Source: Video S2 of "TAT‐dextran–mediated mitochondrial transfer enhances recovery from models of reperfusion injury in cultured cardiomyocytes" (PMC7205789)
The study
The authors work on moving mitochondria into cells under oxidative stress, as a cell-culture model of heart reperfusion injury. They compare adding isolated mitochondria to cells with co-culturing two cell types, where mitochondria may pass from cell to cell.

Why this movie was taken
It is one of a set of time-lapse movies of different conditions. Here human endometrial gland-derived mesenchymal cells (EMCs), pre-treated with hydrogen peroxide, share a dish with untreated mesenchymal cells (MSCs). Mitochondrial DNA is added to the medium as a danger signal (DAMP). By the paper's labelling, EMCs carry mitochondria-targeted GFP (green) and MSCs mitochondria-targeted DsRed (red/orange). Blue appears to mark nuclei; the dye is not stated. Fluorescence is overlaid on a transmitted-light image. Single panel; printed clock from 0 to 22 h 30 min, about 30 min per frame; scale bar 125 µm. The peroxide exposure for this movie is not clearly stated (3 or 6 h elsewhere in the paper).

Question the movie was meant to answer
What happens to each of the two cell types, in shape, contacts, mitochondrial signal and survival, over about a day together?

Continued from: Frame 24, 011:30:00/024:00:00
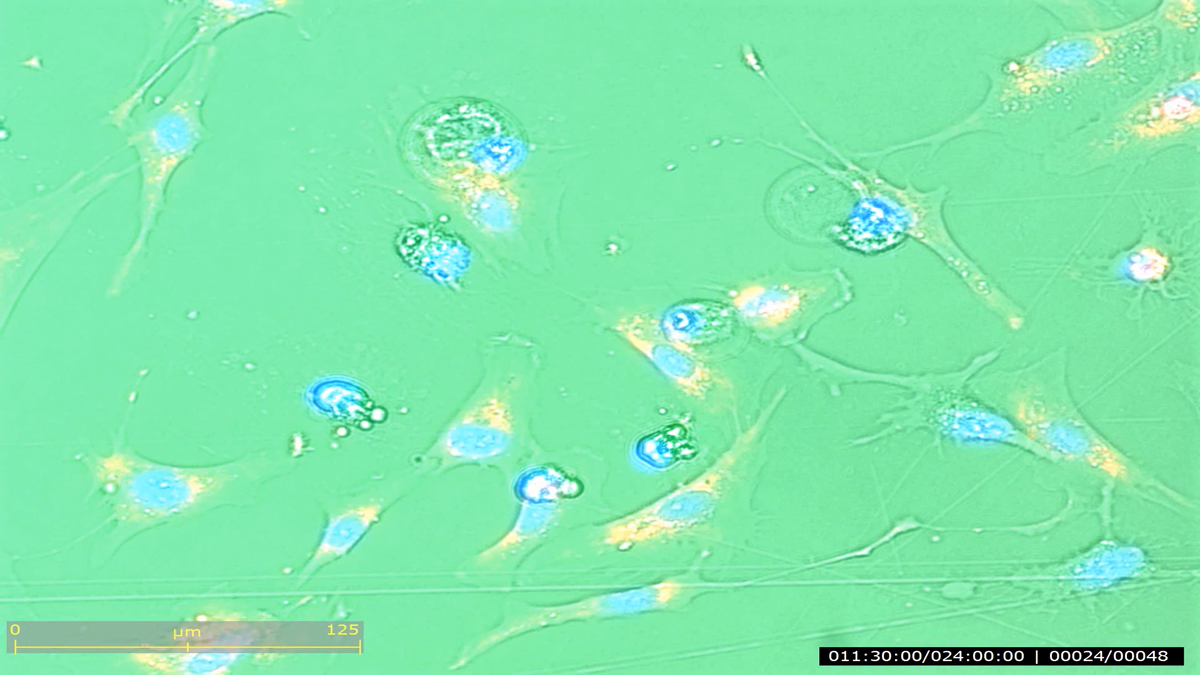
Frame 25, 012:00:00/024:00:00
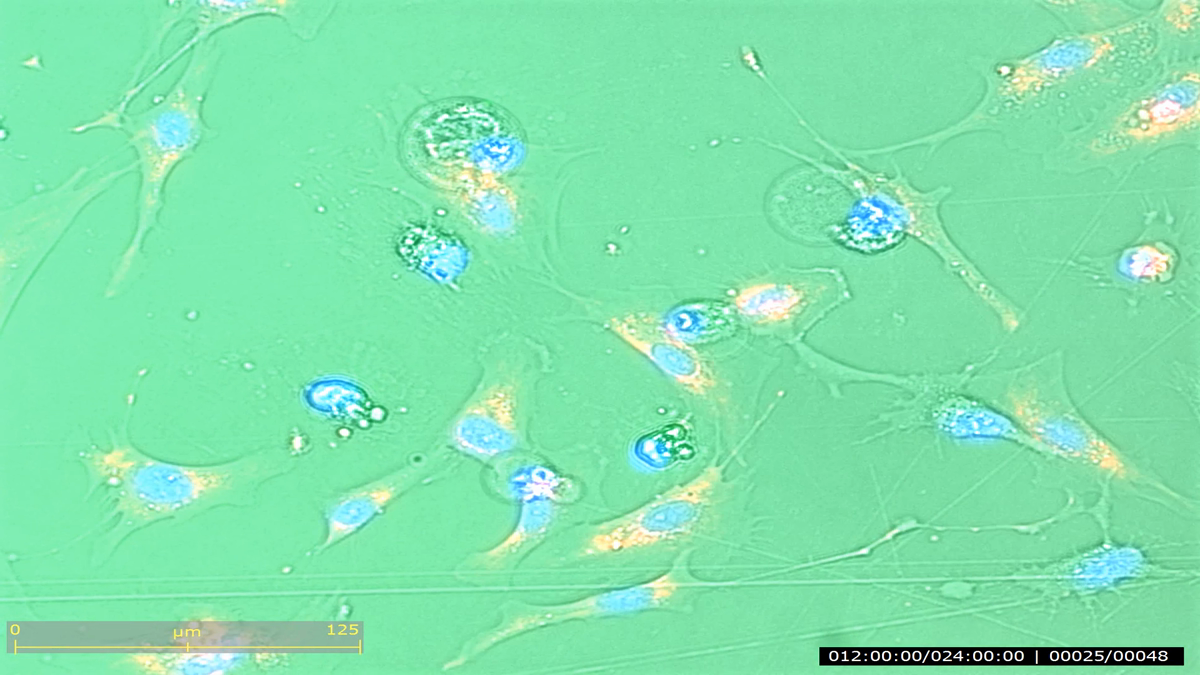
Another dead EMC moves into secondary necrosis. The compact corpse lying against a small MSC below the central cluster gains a pale, wide envelope, while its nuclear stain breaks from a smooth rim into coarse clumps. Water is probably entering as ion pumps and membrane fail. The corpse was not fully stable beforehand, as a bleb on one side had been enlarging for hours; the stain change suggests its chromatin is now collapsing too. The MSC shows no clear uptake, and no new EMC death appears.

The far-right MSC has lost most of its fine processes, leaving a lumpy body with a few short points and scattered beads where processes had been. Its reattachment therefore wasn't sustained, and my reading of it as recovering now looks too confident.

The branched EMC withdraws its upper arm but keeps its long arm and its contact with the MSC. Healthy MSCs still crawl: one pulls in its long tail, leaving a thin retraction fibre as its body advances, and another extends a DsRed-bearing tip about 13 µm. Neither label visibly crosses.

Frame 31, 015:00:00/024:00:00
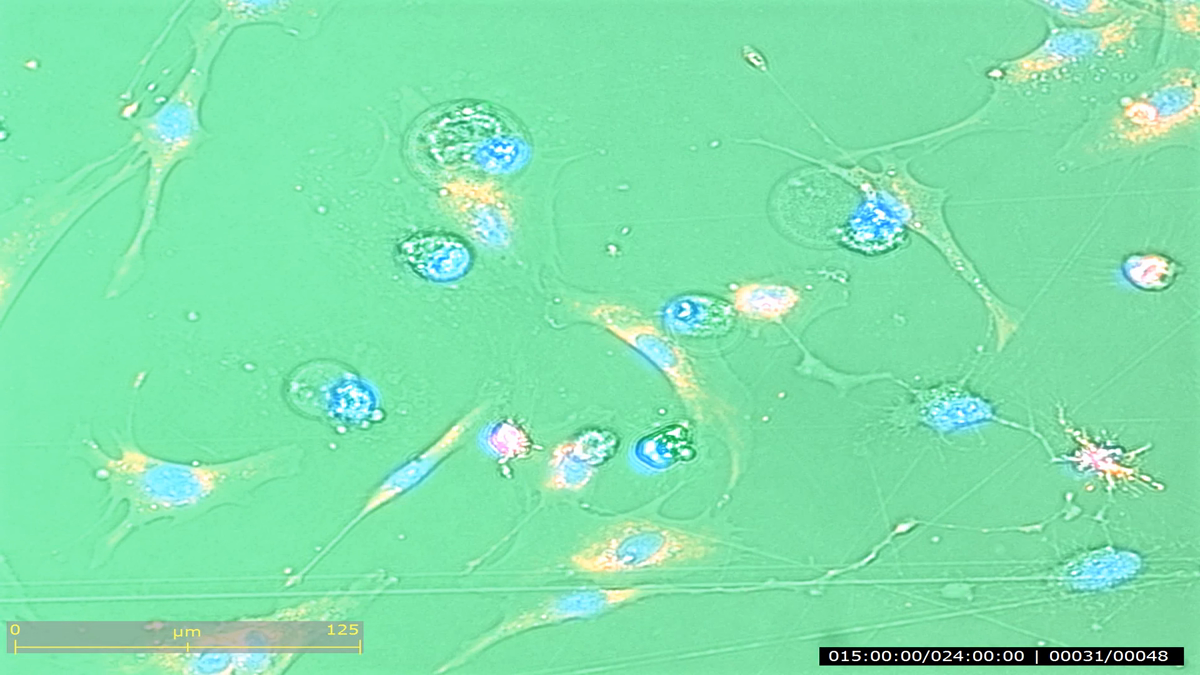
Death now reaches the MSCs, which had no peroxide pre-treatment. One with a small dark vacuole beside its mito-DsRed narrows, then collapses to a spiky ball between 14:00 and 14:30. The branched EMC's partner does the same, leaving radiating processes and only a thin tether to that EMC, which stays attached. The far-right MSC is a smooth ball by 12:30, forms a bubble at 13:00 and ends compact, so death is again the better reading. Factors from dying EMCs, mitochondrial DNA or imaging stress could all contribute; this movie cannot separate them.

The leftmost dead EMC balloons by 12:30, consistent with secondary necrosis, while the sixth loses its blebs by 15:00.

The corpse below the central cluster loses its pale envelope by 12:30, so that swelling was brief: perhaps a bleb retracting or a membrane collapsing. Its small MSC then moves about 20 µm with it, and by 15:00 its nuclear stain has largely faded. They are probably adhering, but engulfment isn't shown. The spindle MSC crawls away from the lower EMC, and its long process draws out into a beaded thread. Other MSCs keep crawling, with no visible label transfer.

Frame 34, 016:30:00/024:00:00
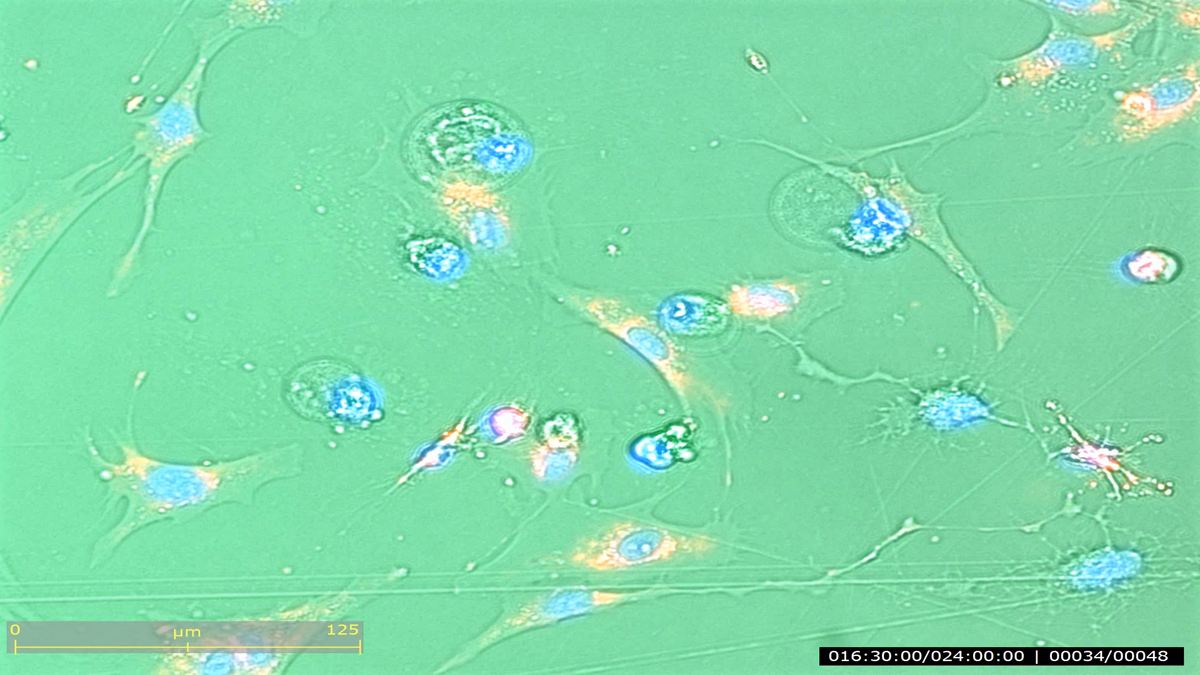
Another MSC fails in this interval, so loss of the cells that had no peroxide pre-treatment is continuing. The slender MSC is still stretched and smooth at 15:30, but by 16:00 it has pulled in to a small, bright body with a tail. By 16:30 it is somewhat longer and jagged, perhaps briefly regaining grip as the far-right MSC did, so its fate isn't settled. It lies beside the MSC that collapsed by 14:30; a local factor could link them, but two cells may be coincidence.

That earlier casualty loses most of its spikes and becomes a smoother ball, while the branched EMC's former partner keeps thin arms now beaded along their length. Both fit dead cells whose cortex and retraction fibres are breaking down.

The sixth dead EMC becomes rougher and its nuclear stain coarser, probably late chromatin collapse. The small MSC's corpse shifts about 13 µm and stays against it, supporting adhesion rather than uptake. Both right-hand EMCs remain attached with fine fringes, and no label visibly crosses.

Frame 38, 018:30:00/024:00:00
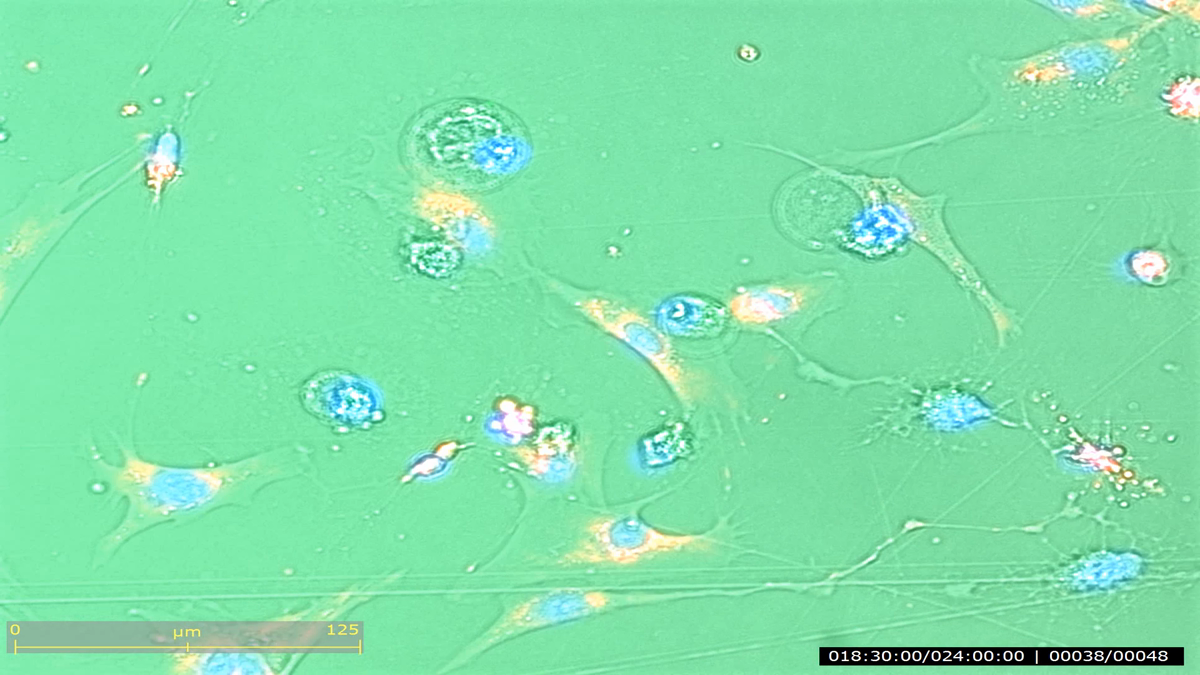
Two more MSCs collapse between 18:00 and 18:30, so the cells spared peroxide are now dying faster than the attached EMCs. The upper-left spindle MSC draws in to a short body with clumped mito-DsRed at one end, and the far upper-right one becomes a blebbing ball. They lie far apart, which makes a purely local signal less likely and a shared stress, from the medium or imaging, more plausible. The slender MSC stays contracted, weakening my suggestion that it was regaining grip. The smooth MSC ball beside it breaks into large blebs by 18:30, and the beaded arms of the branched EMC's former partner come apart into droplets, probably membrane fragments.

Older EMC corpses are breaking down. One below centre swells a bubble filled with diffuse nuclear stain at 17:00, gone by 17:30, suggesting chromatin leakage and rupture. The sixth gradually loses nearly all its stain while neighbours keep theirs, probably from DNA degradation or leakage. Both right-hand EMCs remain attached, with no visible label transfer.

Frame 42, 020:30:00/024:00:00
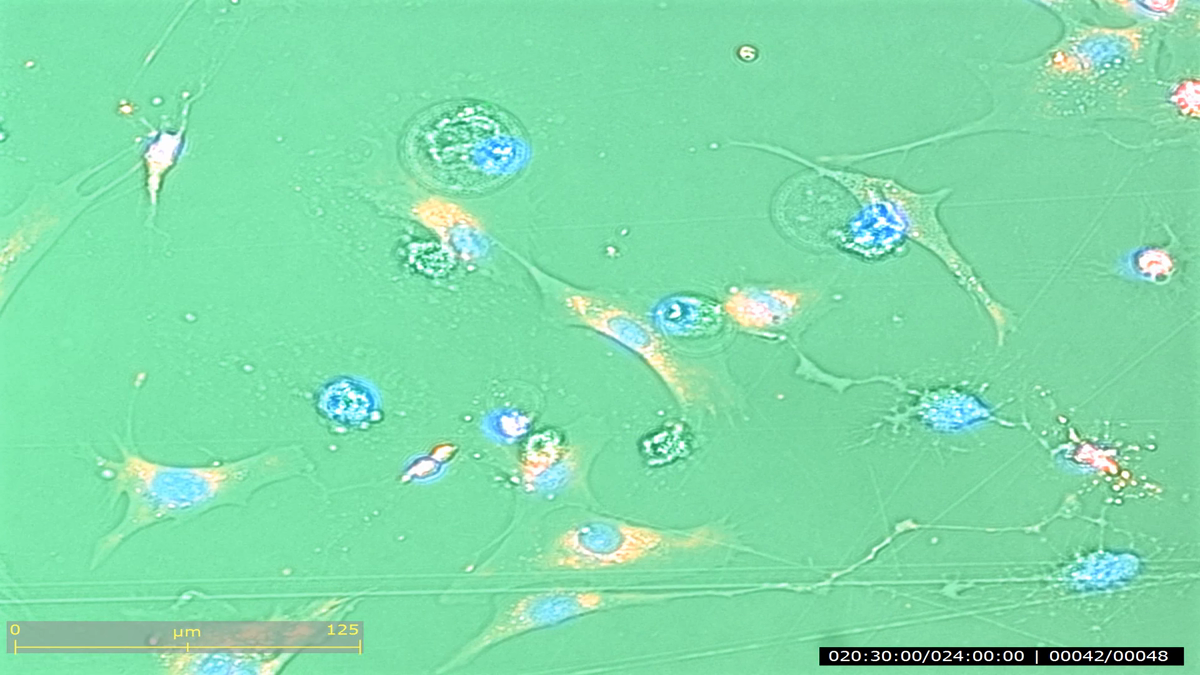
Dead cells are now losing membrane integrity, and the MSCs are reaching this stage too. The MSC ball that was blebbing at 18:30 has lost its blebs and nearly all its mito-DsRed by 19:00, leaving a compact, stained nucleus beside a faint, empty-looking bubble. This fits secondary necrosis, with the membrane rupturing and mitochondrial contents dispersing. An EMC corpse below the central MSC loses its remaining nuclear stain in the same half hour but keeps its granular body, probably through DNA leakage or degradation. The leftmost EMC corpse loses its pale envelope by 19:00, perhaps because the membrane collapsed.

The collapsed upper-left MSC becomes a spiky, tailed body without re-spreading, and the one that rounded up at the upper-right edge stays a compact ball. No further MSC clearly collapses: the MSC beside that ball remains spread, though full of small vesicles. Surviving MSCs still crawl: one nucleus moves about 10 µm, and the central MSC extends a process to the MSC beside the uppermost corpse. Both carry DsRed, so exchange between them would be invisible. The right-hand EMCs remain attached and nearly unchanged.

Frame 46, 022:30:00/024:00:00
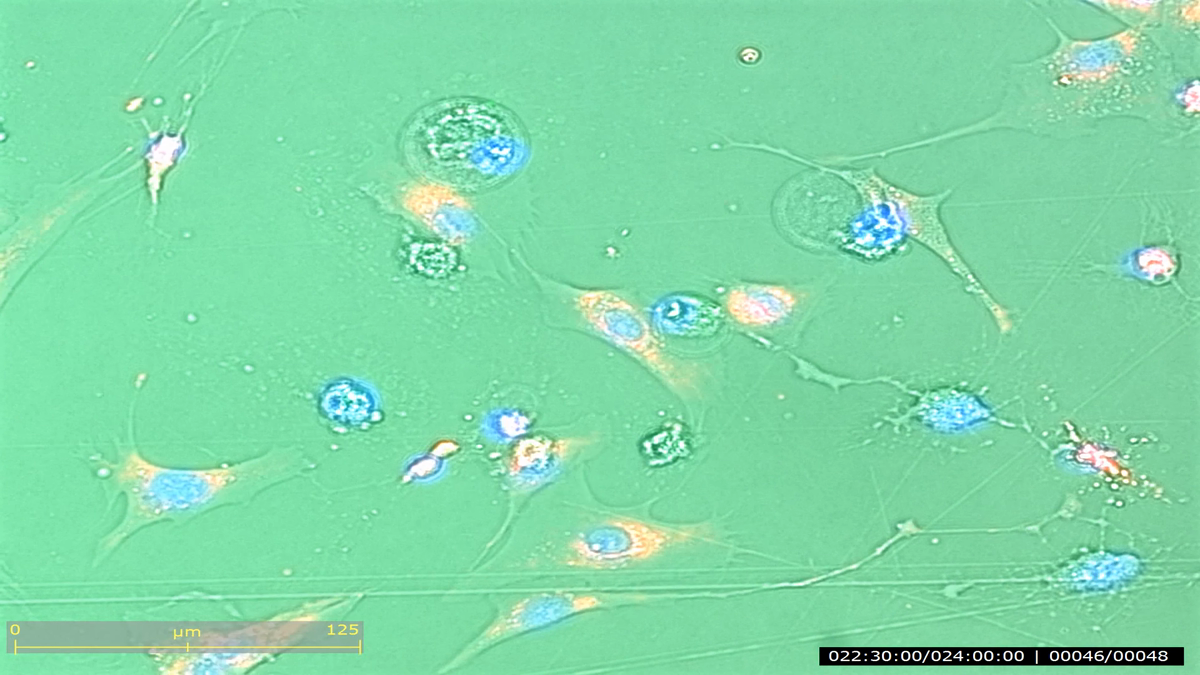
No new cell clearly dies in these two hours, so the late wave of MSC loss has paused and most change is slow movement by survivors. The most informative cell is the small MSC carrying an EMC corpse. From about 21:30 the granular corpse shifts from beside the nucleus to partly over it, while the MSC extends a DsRed-bearing tip and firms up a tail. A cell moving with its cargo like this reopens engulfment, which I had ranked below adhesion, but the corpse could still lie on top. DsRed around it is no proof of mitochondrial transfer.

The spindle MSC's process still reaches the lower right-hand EMC as a beaded thread nearly 180 µm long. It has been drawn out as the MSC crawled away, more like a retraction fibre than a growing nanotube, and the EMC shows no DsRed.

The MSC beside the uppermost corpse crawls about 9 µm away from the central MSC, whose connecting process thins into fine strands as its body shortens and nucleus rounds. The MSC nearest the branched EMC also rounds somewhat, perhaps losing adhesion. Older corpses barely change, and both right-hand EMCs stay attached, so survival is mixed in both populations.

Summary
Peroxide-damaged EMCs stay flat for a variable time, then die abruptly, probably as each crosses its own damage threshold. Six of the eight attached EMCs followed from the start contract into blebbing balls, consistent with apoptosis: two by 0:30, then singly by 2:30, 4:30, 5:30 and 10:00. Another, in the central cluster, is probably already dead at 0:00. The corpses are rarely cleared. Several later balloon, from about 6:00, or lose nuclear stain (15:00–19:00), which fits secondary necrosis as membranes and chromatin fail.

MSCs mostly crawl and remodel their processes for the first half, although one contracts by 8:00, briefly re-spreads and is a dead-looking ball by 13:00. MSC loss then dominates: two collapse by 14:30, another by 16:00 and two by 18:30. Some of these dead cells also bleb, fragment or lose mito-DsRed.

By 22:30 several MSCs remain spread. The two right-hand EMCs are still attached but withdrawn into spiky outlines, so they have persisted without visibly recovering.

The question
Partly answered. Shape and survival are clear: most EMCs round and die between 0:30 and 10:00, while most MSC collapse comes between 14:00 and 18:30. Contacts form, remodel and break. The branched EMC's bridge to its partner MSC is only a thin tether after the MSC collapses. A spindle MSC's process reaches the lower EMC by about 6:30 and is later drawn out into a beaded thread nearly 180 µm long.

Mitochondrial signal is the weak point. GFP looks dense in contracted EMCs, some dead MSCs lose DsRed, and neither label visibly crosses between living cells; the two surviving EMCs show no DsRed of their own. The mixed labels in the central cluster resolve by 8:00 into a separate dead EMC between two MSCs. The corpse on the small MSC at 22:30, and a fragment that settles over another MSC's perinuclear mitochondria from 1:30, could be engulfed or stacked. In this movie alone, the effects of peroxide, mitochondrial DNA and co-culture cannot be separated.

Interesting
1. MSCs that received no peroxide die late and in scattered places. In Video S1, which shows the same two cell types on the same schedule and magnification, EMCs also round up and die, yet at least six MSCs are still spread at 22:30. That makes light damage or dying EMCs alone less likely and the added DNA more interesting, but I don't know S1's exact condition, and each movie is one field. Testing needs MSCs alone, with and without DNA, a TLR9 inhibitor, transferred medium and reduced illumination.

2. EMC corpses persist for hours and follow different routes: the uppermost keeps a wide envelope to 22:30, whereas the sixth loses its nuclear stain. They may differ in membrane rupture and DNA breakdown, and could release more danger signals. In other work on endometrial mesenchymal cells, high peroxide doses caused both delayed membrane-permeable death and apoptosis (PMC3767075). Annexin V, a membrane-impermeant dye, a caspase reporter and confocal imaging with a pH-sensitive corpse label would test rupture, death route and MSC uptake.

3. The branched EMC outlasts its MSC partner. Contact may have helped, or this EMC may simply have been tougher; sublethal peroxide can also leave endometrial mesenchymal cells senescent and apoptosis-resistant (PMC3767075). With one pair, I consider any of these only a guess. Testing needs many tracked pairs, membrane-potential dye, a senescence marker and separated cultures, which would also show whether the static, spiky EMCs are alive.

